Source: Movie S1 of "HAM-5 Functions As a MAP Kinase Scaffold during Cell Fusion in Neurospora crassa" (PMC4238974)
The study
In the fungus Neurospora crassa, germinated asexual spores (germlings) that lie close together can communicate, redirect their growth and fuse through specialised tubes called conidial anastomosis tubes (CATs). The authors looked for proteins that may be targets of the MAP kinase MAK-2 in this process. One candidate was HAM-5, a protein of unknown biochemical function; mutants lacking it were already known to be defective in fusion.

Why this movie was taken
To follow HAM-5 tagged with GFP in live germlings placed close to one another. The strain is wild type carrying ham-5-gfp, by default driven by the tef-1 promoter. Left panel: brightfield. Right panel: GFP fluorescence (green), reporting HAM-5-GFP, in the same field. The methods describe spinning-disk confocal imaging with a 100x objective. The printed clock runs from 00:00:00 to 01:30:30 h over 182 frames, so about 30 s per frame. No scale bar is visible. Several cells are in view; the caption refers to two germlings but does not mark which.

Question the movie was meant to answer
Where is HAM-5-GFP in germlings near one another, and does its distribution change over time?

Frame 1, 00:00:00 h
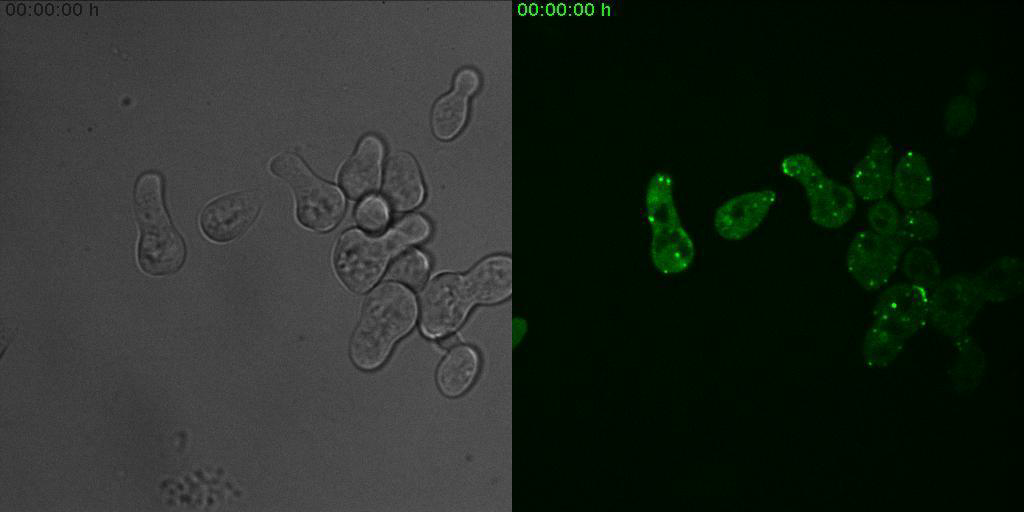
These Neurospora germlings are asexual spores that have put out short tubes and, when genetically alike neighbours lie close, can steer toward each other and fuse into one shared network. Each cell must both send and sense an attractant that has not been identified. Earlier work showed that the MAP kinase MAK-2 and the protein SO appear alternately at the two facing tips, switching every few minutes, as if the cells take turns signalling and listening. The movie asks whether HAM-5, which fusion requires, sits in this machinery and moves with it. Because the tef-1 promoter is expected to keep expression fairly steady, local changes over minutes should mainly reflect redistribution of HAM-5-GFP.

At the start, HAM-5 is spread through the cytoplasm, left out of rounded compartments that are probably nuclei or vacuoles, and gathered into puncta, many near the cell edge. The most telling pair is separated by a narrow gap: one germling's bent tip carries a HAM-5 crescent on the side facing its neighbour, whose tapered tip holds only a few small puncta. Another crescent lies where two clustered cells abut. This asymmetry fits alternating recruitment, but one frame cannot distinguish that from a fixed difference between cells or in focus.

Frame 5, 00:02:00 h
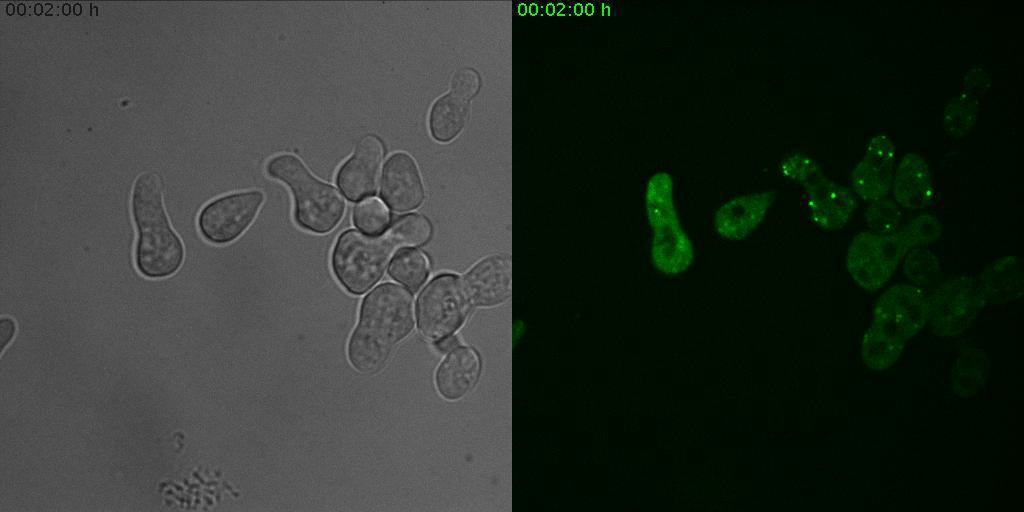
HAM-5 is moving between membrane-associated assemblies and a dispersed pool, so its crescents look temporary. In the lower clustered germling, the contact-site crescent fades within about a minute. Puncta remain prominent through the cell for a while, then most are lost, leaving largely diffuse cytoplasmic HAM-5 by 00:02:00. The tapered germling has lost its tip puncta by 00:00:30 and is almost uniform. The bent germling behaves differently: its tip crescent stays strong at first, while puncta appear in its neck and body, and by 00:02:00 the crescent itself looks like separate puncta.

Cells go through this out of step, with some gaining puncta as others lose them, so bleaching cannot easily explain it. The bright-field focus drifts steadily over these two minutes, however, so the apparent break-up of the bent-tip crescent may be a new optical section rather than disassembly. Changes this fast suggest that HAM-5 complexes assemble and come apart, probably under regulation such as phosphorylation, rather than being made and degraded. A fixed difference between the partners is not excluded, because the neighbour's tip has not yet gained a crescent; alternation remains unproven.

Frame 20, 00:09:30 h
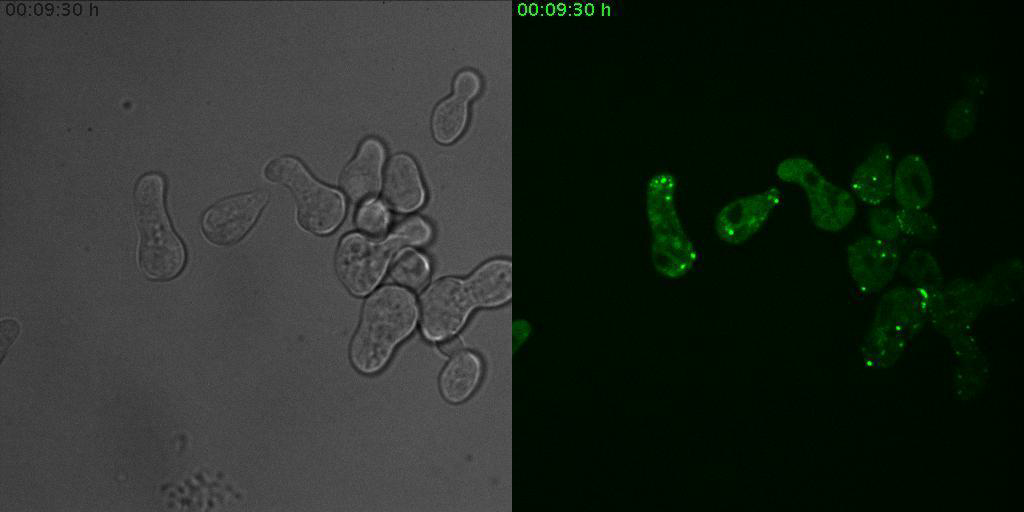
HAM-5 now passes from one facing tip to the other, the first direct evidence here for alternation. The tapered tip, bare at 00:00:30, carries a crescent by 00:03:00, while the bent tip still holds its own until about 00:04:00. The bent germling then loses its tip and body puncta and is nearly uniform by 00:07:00, whereas the tapered crescent lasts to about 00:06:30 before shrinking to a few puncta by 00:08:00. Focus drifts and resets several times here, so brief changes in crescent texture are unreliable, but the exchange is clear between frames of similar focus. The handover overlaps, and the bent tip has not yet reloaded.

The tapered cell gains body puncta soon after its tip crescent, as the bent cell did. This suggests a cycle of assembly and delayed disassembly, probably negative feedback through phosphorylation; in other Neurospora work HAM-5 puncta form without MAK-2 but then fail to disperse (PMC4239118).

The lower clustered germling rebuilds its contact-site crescent by 00:09:30, so recruitment recurs. The isolated elongated germling, about three-quarters of a germling width from the tapered cell, also gains puncta at its tip and base, so assembly does not require a closely facing tip.

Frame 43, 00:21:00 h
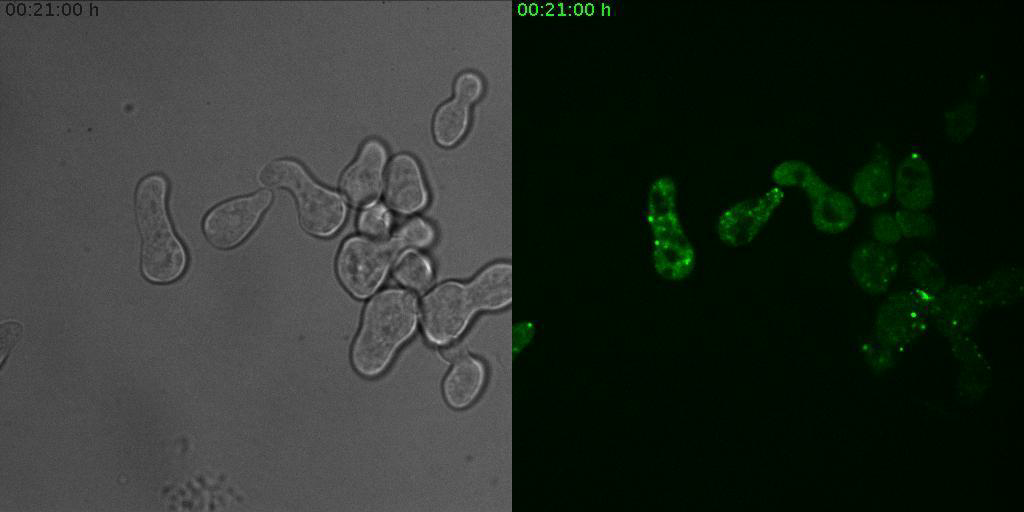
The facing pair has now completed a full exchange while growing together, and HAM-5 is recruited to the two tips in near-antiphase. Both tips advance and the gap closes from about a third of a germling width to almost nothing, as expected of cells steering toward each other. The bent germling reloads: diffuse at 00:09:30, it carries a strong tip crescent from about 00:13:00, while its tapered partner is nearly uniform. The bent tip then weakens and is diffuse by 00:18:00, as HAM-5 gathers at the tapered tip from about 00:16:00, forms a crescent there by 00:17:00 and spreads as puncta through that cell's body by 00:19:00. Tapered-tip loading recurs after roughly 14 minutes and bent-tip loading after about 12–13, which supports turn-taking over independent flicker. Fusion is not visible.

The lower clustered germling passes through a diffuse phase, and its contact-site crescent, back by about 00:20:00, peaks near 00:21:00, 11 minutes after the last peak. The isolated elongated germling also becomes diffuse, then regains puncta, mostly along its sides and base. Each cell may have its own excitable assembly cycle, with delayed inhibition ending each pulse and partner signals setting its timing and aiming it at the facing tip.

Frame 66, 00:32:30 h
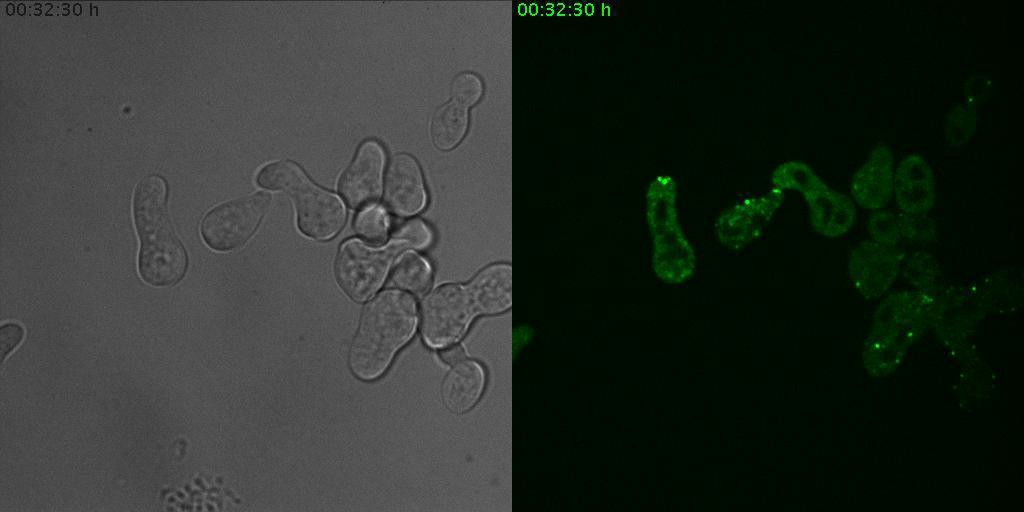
The facing pair runs another full exchange, now with the tips apparently touching, so alternation continues after first contact. The tapered germling loses its tip puncta and the bent one builds a strong crescent by 00:24:30–00:25:00. Bright puncta appear in the bent cell's neck from 00:25:30, while the crescent is still whole; the crescent fragments at 00:28:30 and is gone by 00:29:00. HAM-5 then concentrates at the tapered tip, where it meets its partner, from 00:30:00, and body puncta are prominent there from 00:31:00 to 00:32:30. The bent tip reloads about 12 minutes after its last crescent, so the rhythm is roughly maintained.

One cell is punctate while the other is diffuse, which suggests that their cytoplasms have not yet mixed. Contact-site HAM-5 may help the cells recognise arrival and prepare for wall breakdown, though neither is visible.

The isolated germling forms crescents at its tip and base at 00:23:00, then from 00:29:30 collects HAM-5 mainly at its tip. HAM-5 can therefore polarise without a touching partner, though the tapered cell is close enough that a diffusible cue could still be acting.

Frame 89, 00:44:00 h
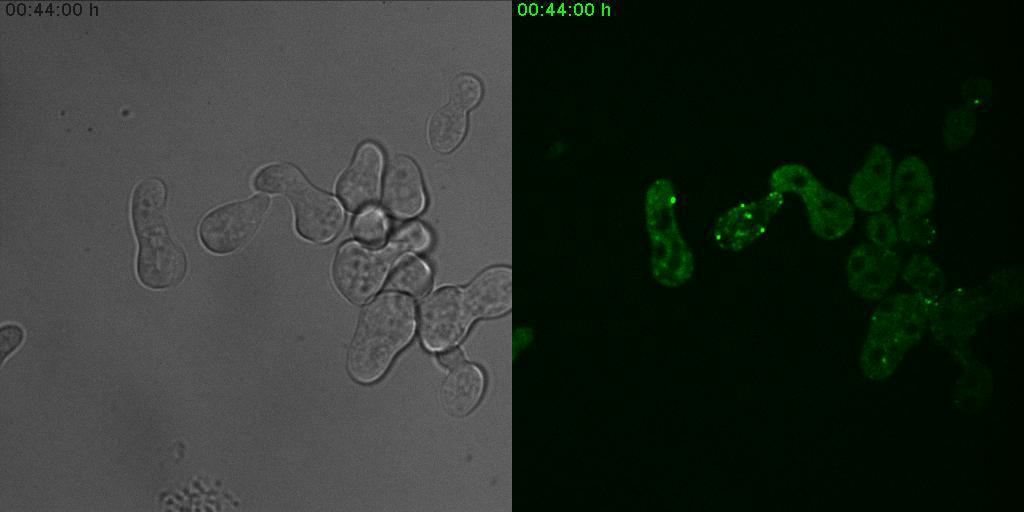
The touching pair completes another exchange, so contact has not yet stopped the oscillation. HAM-5 stays punctate in the tapered germling until about 00:36:30, when the bent cell starts loading the contact site. By 00:38:00 the bent tip carries a strong crescent and its partner is mostly diffuse. A few neck and body puncta accompany that crescent from about 00:37:00 to 00:40:00; it breaks up by 00:42:00 as the tapered cell regains puncta. By 00:44:00 the bent cell is diffuse and its partner strongly punctate.

Bent-tip crescents are now about 13 minutes apart. Their persistence argues against a one-time arrival response; HAM-5 may repeatedly organise MAK-2 signalling complexes at the membrane. The opposite states still suggest unmixed cytoplasms, and no opening is visible.

The lower clustered germling also reloads its contact site, peaking around 00:38:00–00:40:00. The isolated germling is diffuse from about 00:36:00 to 00:40:00, then regains puncta. Its pulses have begun every 10–11 minutes so far, which would fit either a rhythm of its own or cues from its neighbour; a cell-autonomous rhythm is known for another fusion protein, EOP-1, but was not seen for others such as SO (PMC13075794).

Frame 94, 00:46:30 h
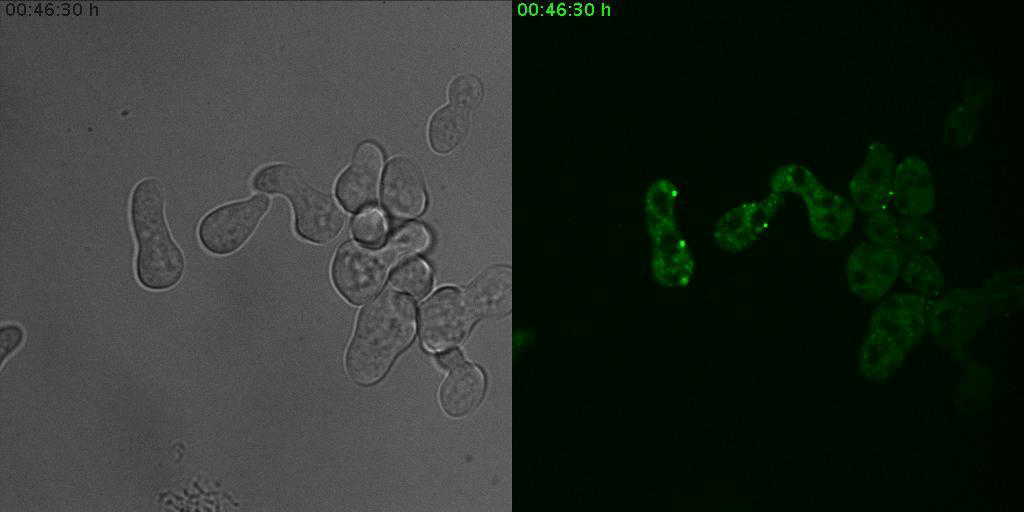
The tapered germling may be starting to leave its assembled phase. HAM-5 puncta, strong in its body and at the contact site at 00:44:00, shrink and dim; by 00:46:30 the contact-site cluster is nearly gone and only one or two brighter spots remain. The bright-field focus has slipped by 00:46:30, however, so part of this loss is probably puncta leaving the optical section. Its partner, the bent germling, stays diffuse until about 00:46:00, then turns slightly granular without forming a crescent. This could be the start of reloading, which is due around 00:49 to 00:51 if the rhythm holds. The narrowing difference is too small and too focus-dependent to suggest cytoplasmic mixing, and no opening is visible.

The isolated germling goes the other way. It keeps a spot below its tip and, from 00:45:00, gathers HAM-5 into a few unusually bright foci along its side and base. These may be many complexes clustering together, again without a touching partner. In the lower clustered germling, contact-site and body puncta mostly fade by 00:46:30, ending its pulse.

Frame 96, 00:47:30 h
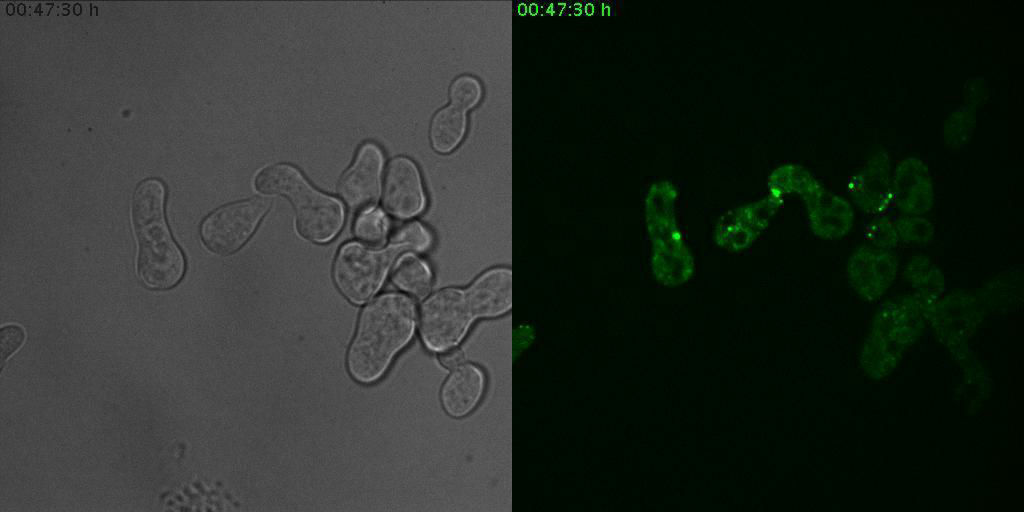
HAM-5 is again concentrated where the touching pair meets: a spot appears at the contact by 00:47:00 and is larger and brighter at 00:47:30. The bent germling may be starting to load, slightly early for its 12–14 minute rhythm, since its body is diffuse as it was before earlier crescents. But the cells are too close to assign the spot, and the tapered germling still holds body puncta, so it could own some of it. Their different states still argue against free cytoplasmic mixing.

The bright-field focus is reset at 00:47:00, so some of the tapered cell's returning puncta probably re-entered the optical section rather than forming anew. The contact spot keeps growing after the reset, which favours real recruitment there.

The isolated germling retains its side focus while its tip and base foci dim or vanish, and the upper clustered cells show brighter puncta along their edges and contacts. Both could reflect HAM-5 redistribution, but over one minute focus could contribute.

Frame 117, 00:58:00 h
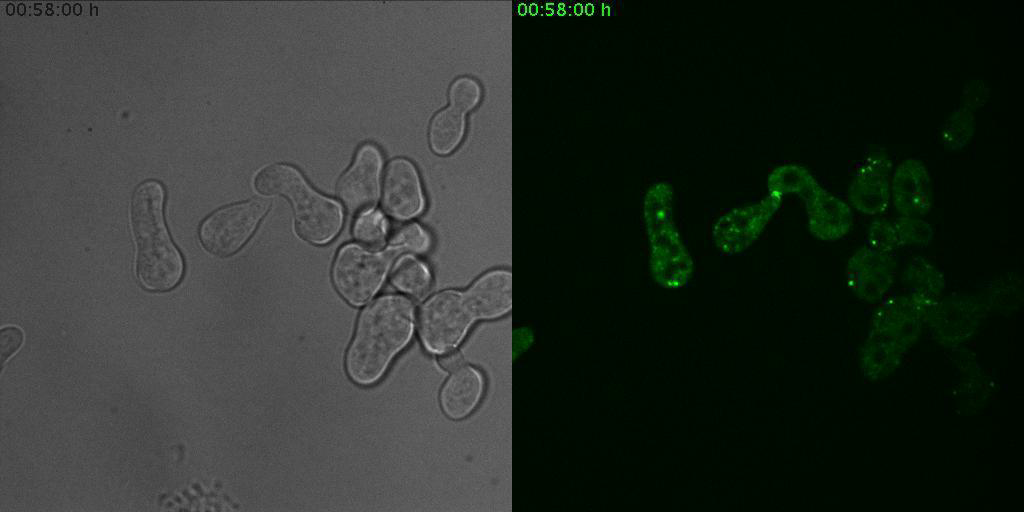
The touching pair completes another exchange, and its order suggests that the spot seen at 00:47:30 was the bent germling starting to load. By 00:49:00 HAM-5 forms a strong crescent along the bent tip, with a few bright body puncta, and by 00:51:00 its tapered partner is mostly diffuse. The bent crescent breaks into small puncta by 00:53:00 as puncta return to the tapered cell. By 00:54:30 HAM-5 caps the tapered tip while the bent cell is nearly uniform; that cap shrinks to a compact spot by 00:58:00, though body puncta persist.

Unlike earlier exchanges, the contact no longer empties between pulses. HAM-5 there is brighter than before and shifts from one side of the junction to the other, so recruitment is becoming continuous at the site although each cell still takes its turn. Accumulation at the contact point is known for HAM-5 in other germling pairs (PMC4239118). Bent-tip loading comes about 11–13 minutes after the last, and the opposite states argue against cytoplasmic mixing.

In the isolated germling the lasting side focus is probably carried toward the tip: between about 00:49:30 and 00:53:00 a bright focus shifts along roughly a third of the cell's length. Puncta then spread along its body and base by 00:58:00, so its recruitment sites keep shifting without a touching partner.

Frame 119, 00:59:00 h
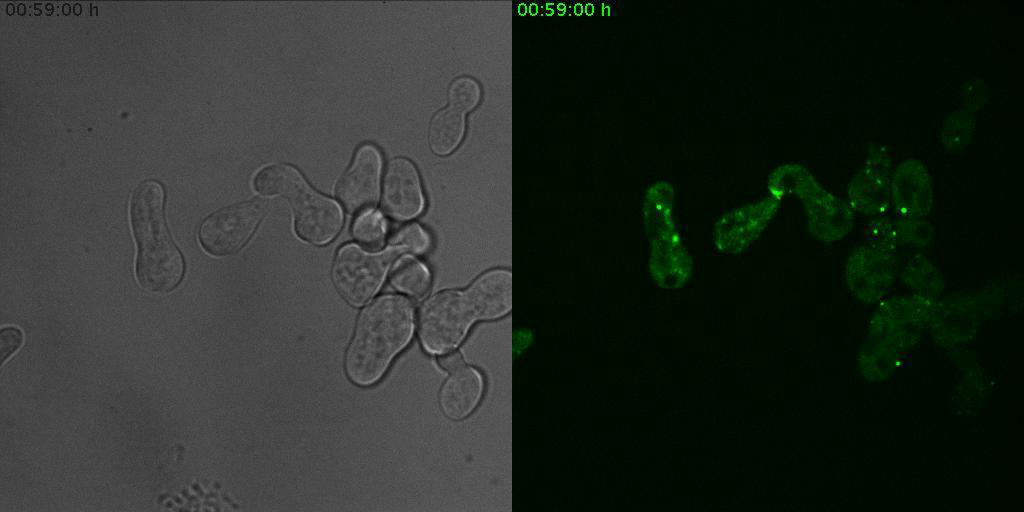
The bent germling is probably starting its next loading phase. HAM-5 at the contact is a compact spot until 00:58:30, then by 00:59:00 spreads into a short crescent that seems to follow the bent cell's tip. This comes about 12 minutes after the contact spot that preceded its last crescent, so it fits the rhythm. The tapered germling still has many body puncta, though mostly finer ones, while its partner's body remains largely diffuse. As in earlier handovers, one cell therefore seems to start recruiting before the other has finished dispersing. The cells touch too closely to exclude a contribution from the tapered tip, but their different states still argue against free cytoplasmic mixing.

In the isolated germling, HAM-5 leaves the extreme base, and a bright side focus appears at its waist by 00:59:00 while a focus persists below the tip. Clusters may be moving or re-forming at new sites, although movement through the optical section could contribute over one minute.

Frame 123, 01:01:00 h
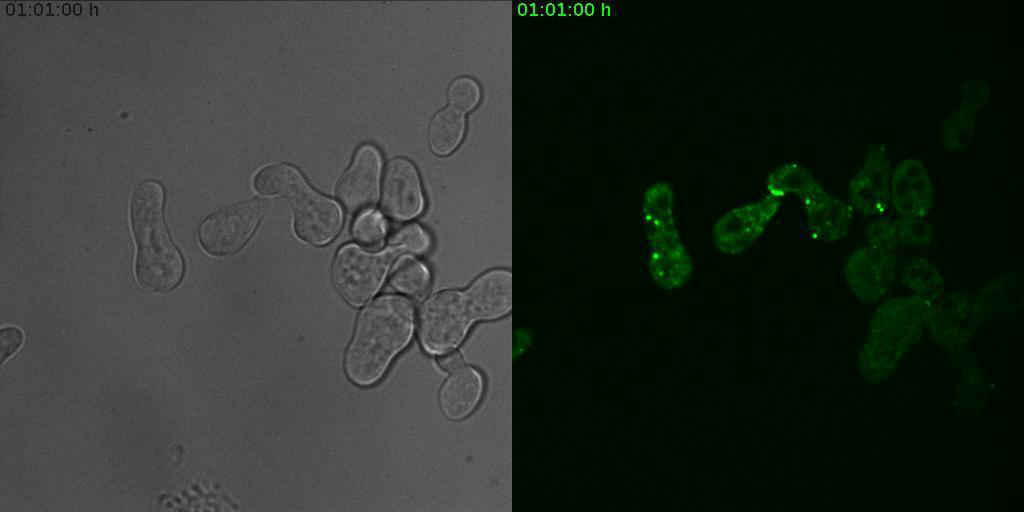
HAM-5 loading now clearly belongs to the bent germling, supporting the earlier reading of the short crescent. By 01:00:00 that crescent has become a thick, bright band along the bent tip where it meets its partner, and it persists through 01:01:00. Over the same minute the tapered germling loses most of its body puncta and becomes largely diffuse. The strong crescent returns about 11 minutes after the one at 00:49:00, so the contact still supports near-antiphase cycling, with no visible opening.

The bent cell also gains bright foci along its neck and base by 01:00:00, while the tip band is still intact. Some stay at nearly the same edge position for a minute, which suggests complexes held at the cortex rather than fragments shed from the tip. The activating signal probably spreads through the cell, while contact cues concentrate assembly at the tip.

In the isolated germling, HAM-5 foci keep shifting between base and sides. The lower clustered germling is almost uniform by 01:01:00, although focus may contribute to the loss of single spots.

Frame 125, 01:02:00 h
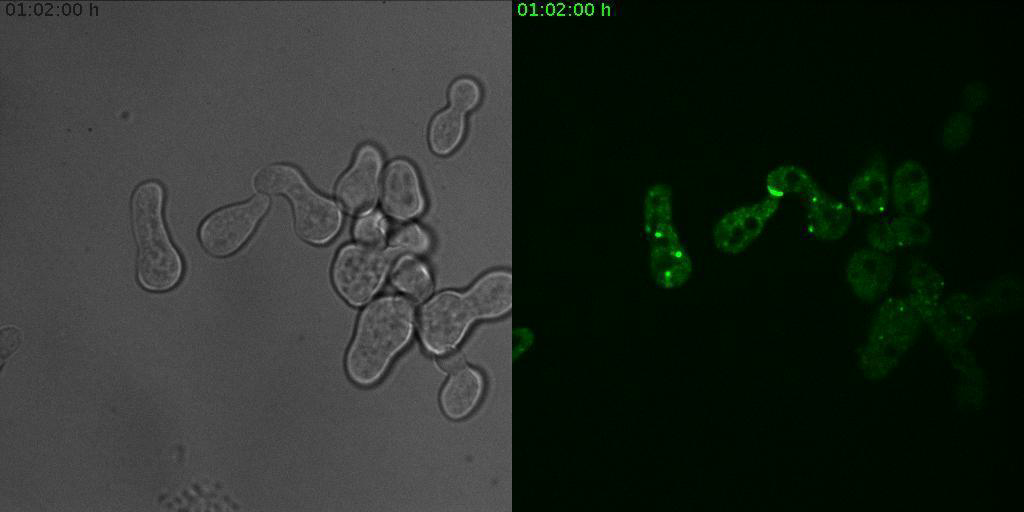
The bent germling is holding its assembled phase: HAM-5 stays concentrated in a bright band along its tip throughout this minute, while its tapered partner remains largely diffuse. The band has now lasted about two minutes without breaking up, so the handover back has not begun. This suggests that recruitment at the contact is still outpacing the delayed inhibition that probably ends each pulse. HAM-5 in the tapered cell surrounds several sharply excluded round compartments, probably nuclei or vacuoles, with only fine puncta left. The cells' different states still give no sign of cytoplasmic mixing.

Bright foci also remain along the bent cell's neck and base, one at nearly the same edge position, in keeping with complexes held at the cortex. The isolated germling loses its upper side foci, then shows a few strong ones at its waist and base by 01:02:00. Focus drifts over this minute, so some of these foci, and the faint puncta in the lower clustered germling, may have entered the optical section rather than newly assembled.

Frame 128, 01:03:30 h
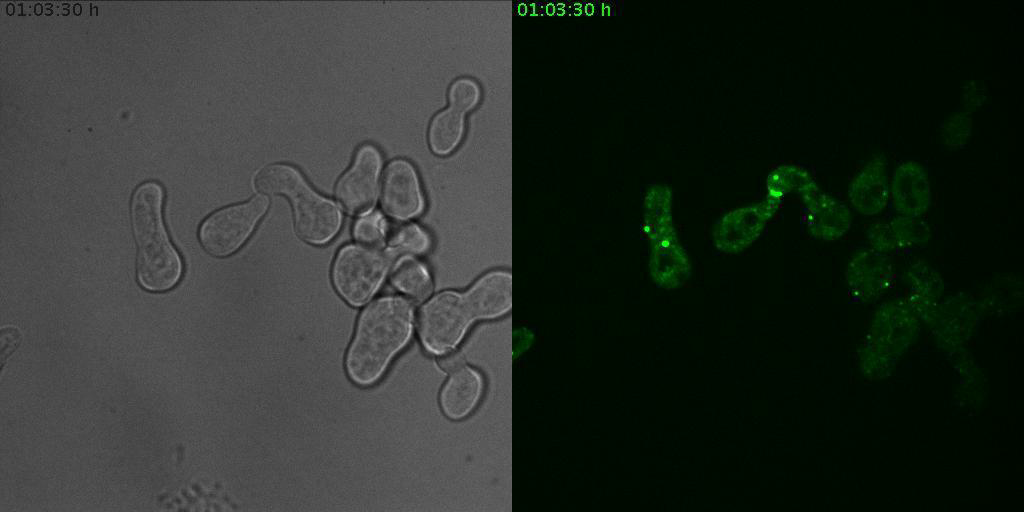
The bent germling is probably nearing the end of its assembled phase. HAM-5 still forms a bright band at the contact, now held for about three and a half minutes, but it becomes shorter and more compact, and by 01:03:30 a separate bright focus lies just behind it in the tip. Earlier pulses fragmented at about this stage, so delayed inhibition may be starting to overtake recruitment; a new cluster forming or drifting into focus is also possible. The tapered germling stays largely diffuse, with slightly more granular HAM-5 in its neck beside the contact. This could be early reloading, but no cap has formed and the handover is not yet visible.

The bent cell's neck focus fades. Its basal edge focus dims, is not seen at 01:03:00, and a bright one appears at 01:03:30 on the same edge about a quarter of the cell's width closer to the neck. A cluster sliding along the cortex could explain this, as could a new one forming there, so the foci may be less fixed than they seemed. The isolated germling loses its basal focus but keeps bright ones at its waist and side. One rounded clustered cell gains edge puncta, again out of step with its neighbours.

